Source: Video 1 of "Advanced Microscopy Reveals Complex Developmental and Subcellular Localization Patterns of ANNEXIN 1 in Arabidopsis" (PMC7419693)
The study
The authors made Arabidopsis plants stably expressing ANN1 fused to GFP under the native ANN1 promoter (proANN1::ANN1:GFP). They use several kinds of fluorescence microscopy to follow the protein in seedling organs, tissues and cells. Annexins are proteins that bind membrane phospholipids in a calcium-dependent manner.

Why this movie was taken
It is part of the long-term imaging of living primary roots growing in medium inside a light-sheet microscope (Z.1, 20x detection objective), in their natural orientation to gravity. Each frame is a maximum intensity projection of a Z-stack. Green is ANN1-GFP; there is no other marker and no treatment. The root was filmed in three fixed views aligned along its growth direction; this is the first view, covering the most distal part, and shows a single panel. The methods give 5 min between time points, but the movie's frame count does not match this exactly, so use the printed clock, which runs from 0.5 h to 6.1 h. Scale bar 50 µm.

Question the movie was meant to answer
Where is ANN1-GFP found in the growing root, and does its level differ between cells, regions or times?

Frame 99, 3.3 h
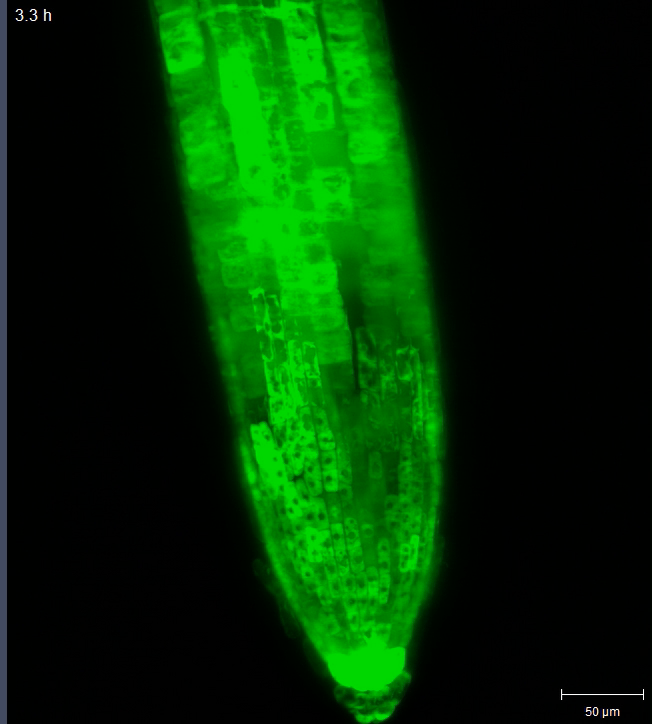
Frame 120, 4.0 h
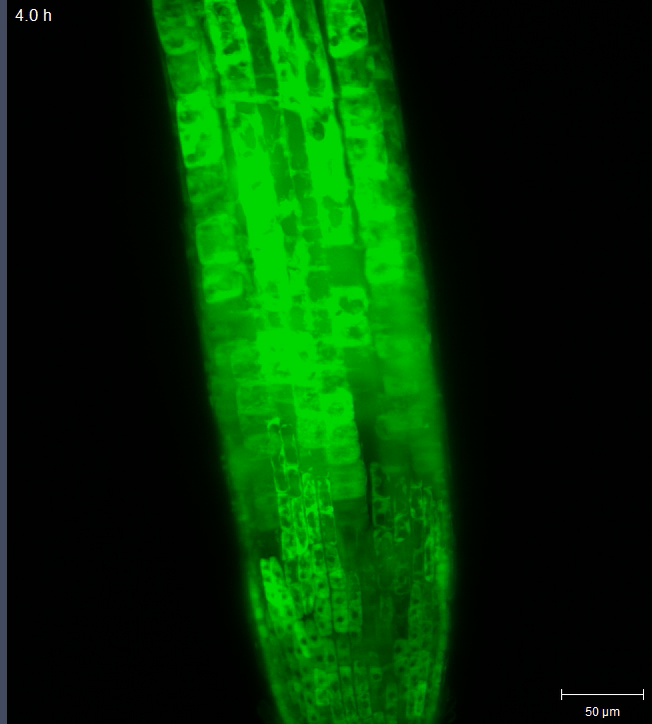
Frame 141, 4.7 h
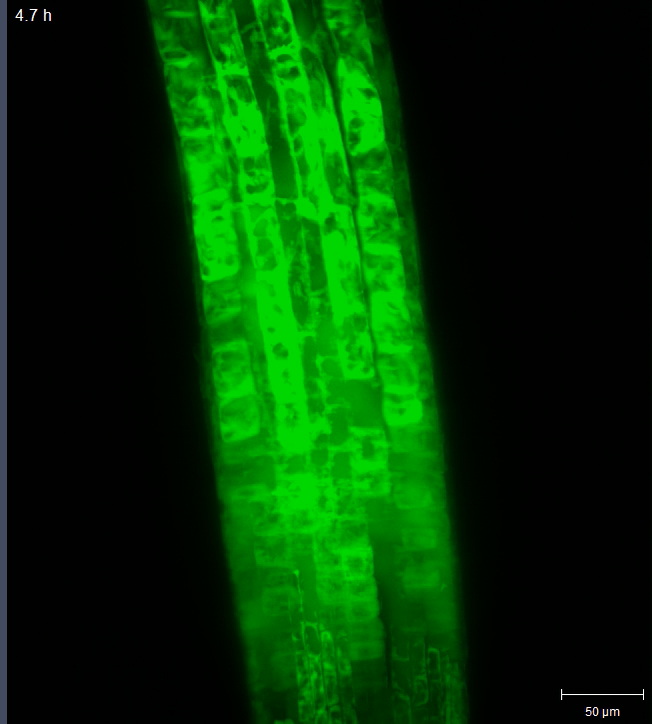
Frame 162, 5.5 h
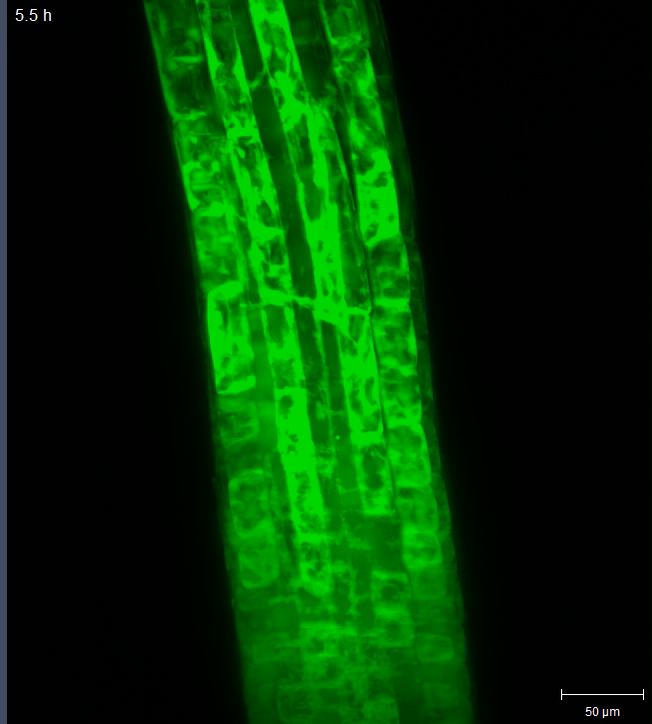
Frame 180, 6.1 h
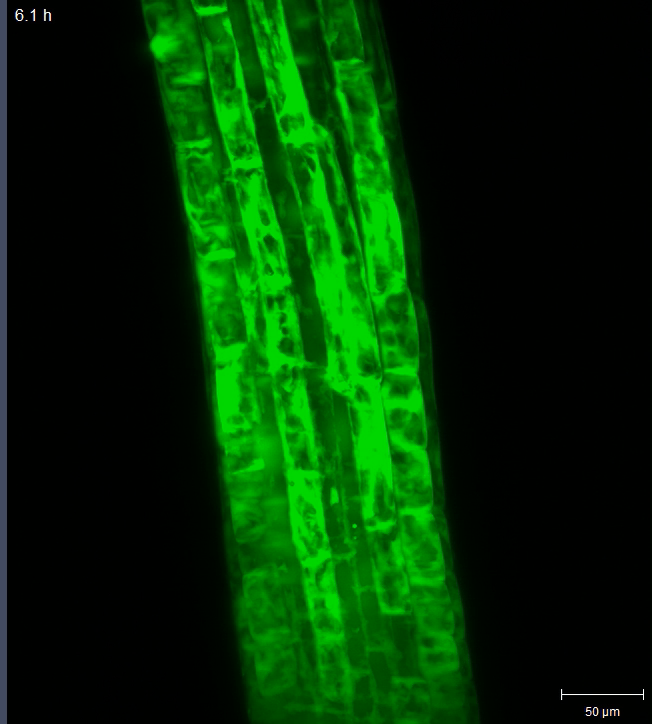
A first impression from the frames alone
A dim cell interrupts a bright epidermal file: ANN1-GFP changes in steps at end walls, not only between files. Seen: a uniformly dim block has a saturated cell directly shootward of it (sharp straight end wall) and a well-labelled cell directly rootward. The contrast lasts more than an hour while all three travel through the light sheet. Illumination should change smoothly along a file, so it does not easily explain two sharp steps. Inference: if bright files are hair files, this cell breaks the file rule. It could be a fate exception, a cell with transiently low ANN1 expression, transgene mosaicism, or a cell with very little cytoplasm. The notes use this cell as a dim landmark but do not point out its place within the file. In the projection, the dim block could also be a neighbouring file wedged between two cells.

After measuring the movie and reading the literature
One dark cell interrupts a bright cell row
In one growing Arabidopsis root, a single elongating surface cell stays dim and featureless for about three hours while the cells directly above and below it in the same column glow with ANNEXIN 1-GFP, close to a place where bright and dark columns appear to swap sides.

First the limits. This is one cell in one root. There is no Z-stack, second reporter, cortical reference or hair outcome, so the cause cannot be tested, and one measurement went against the reading.

What is seen: the source paper treats ANN1-GFP as a property of epidermal files, strong in trichoblasts and weak in atrichoblasts. In Video 1 a column-wide block with straight end walls stays dim between two labelled neighbours. Its median is below both in 12 of 12 measured frames, including 8 of 8 in the claimed interval. Both walls give a positive step in 12 of 12, mostly within 3-10 pixels. Its fine texture is 1.7-3.7 against 7-17 in the neighbours: no strands and no nuclear shadow, so what is seen may be mostly haze from deeper tissue (inference). It elongates 1.29-fold while its neighbours reach 1.35 and 1.5, so it is growing, though least of the three.

What went against it: in Video 2, a separate stack where I matched the same cell by eye, the shootward step repeats in 5 of 5 frames but the rootward neighbour is not brighter in any of 5, although it is more textured. At frame 84 the two views disagree about that step. The cell is then at the edge of Video 2, so fall-off may explain this; that is untested. The contrast with the rootward cell also shrinks at the end of Video 1.

The surroundings change the interpretation. The column is not an uninterrupted bright file. Above, it lines up with a dark, non-hair-like stripe that tapers out; two bright columns then lie side by side, the left one ends at a cross wall, and brightness continues in the right one down to the dim cell. Below the labelled pair it is dim again. The dim cell therefore sits beside a local irregularity of the stripes, and either it or its bright neighbours could be the exception.

Weaker steps along columns are not unusual: another file of this root (3 of 3 frames), Video 9 (possibly a gradient), and the paper's own Fig. 2C, where they go unremarked. The paper's plots pool zones or cell types. Wild-type roots contain about 2% non-hair cells at hair positions.

I favour a cell-by-cell difference in ANN1-GFP level (about 50%) over a local file or fate irregularity (about 35%). The observation holds in Video 1, steps at end walls are real there, and the claim that this cell breaks the hair-file rule is not established. Interest is modest.

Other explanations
1. Local file/fate irregularity, about 35%. For: the dark stripe above, the two bright columns side by side and the sideways transfer of brightness just shootward; the dim cell is smooth like non-hair stripes; wild type has 2.0 +/- 1.0% non-hair cells at hair positions (PMC6465271). The bright cells, not the dim one, could be the exceptions, although that table gives 0.0% hair cells at non-hair positions. Against: no fate marker, no cortex, no hair outcome.

2. Neighbouring file wedged in projection, about 7%. For: the tapering stripe end. Against: the block spans the column between both walls for hours.

3. Silencing or mosaicism, about 4%. For: no second reporter. Against: similar steps in Fig. 2C, though the construct is the same. Free-GFP Fig. S3 looks more even but is 35S-driven and small.

4. Shadow, focus or display, about 2% for the whole effect, but it probably alters the rootward step (Video 1 and Video 2 disagree at frame 84). Dual-side illumination was used.

5. Dead or cytoplasm-poor cell, about 2%. It elongates, though least of the three; passive stretching is not excluded.

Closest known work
Nearest: PMC7419693 (source, opened): same construct; Fig. 2C already displays in-file steps, undescribed. Left as new: one time-lapse case of a near-complete single-cell gap beside a column swap.

PMC6465271 (opened): wild type 2.0 +/- 1.0% non-hair cells at hair positions, 0.0% hair cells at non-hair positions; qky and scm mutants mix reporter-on and reporter-off cells at each position. Same: single-cell exceptions. Differs: fate reporters and hair counts, not ANN1.

PMC4688357 (opened, review): position-dependent fate, ectopic non-hair cells when brassinosteroid signalling is disturbed. No ANN1.

Openings only: PMC6171471 (irregular ETC1 expression), PMC13197226 and PMC4513926 (differences between file types). Six searches found no paper on ANN1 steps within a file.

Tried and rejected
Template registration of Views 1 and 2 gave inconsistent offsets and was discarded. Non-hair stripe and right-file boxes in a check were misplaced and replaced after drawing the boxes. Narrow-band medians in a check were replaced by wider boxes. That the two-sided contrast repeats in Video 2: came out against, 0 of 5 for the rootward side. That the dim cell lies in an uninterrupted bright file: not upheld. That it catches up or collapses: not seen by frame 180, though its contrast with the rootward cell shrinks at the end. Hair outcome: not testable, the movie ends earlier.

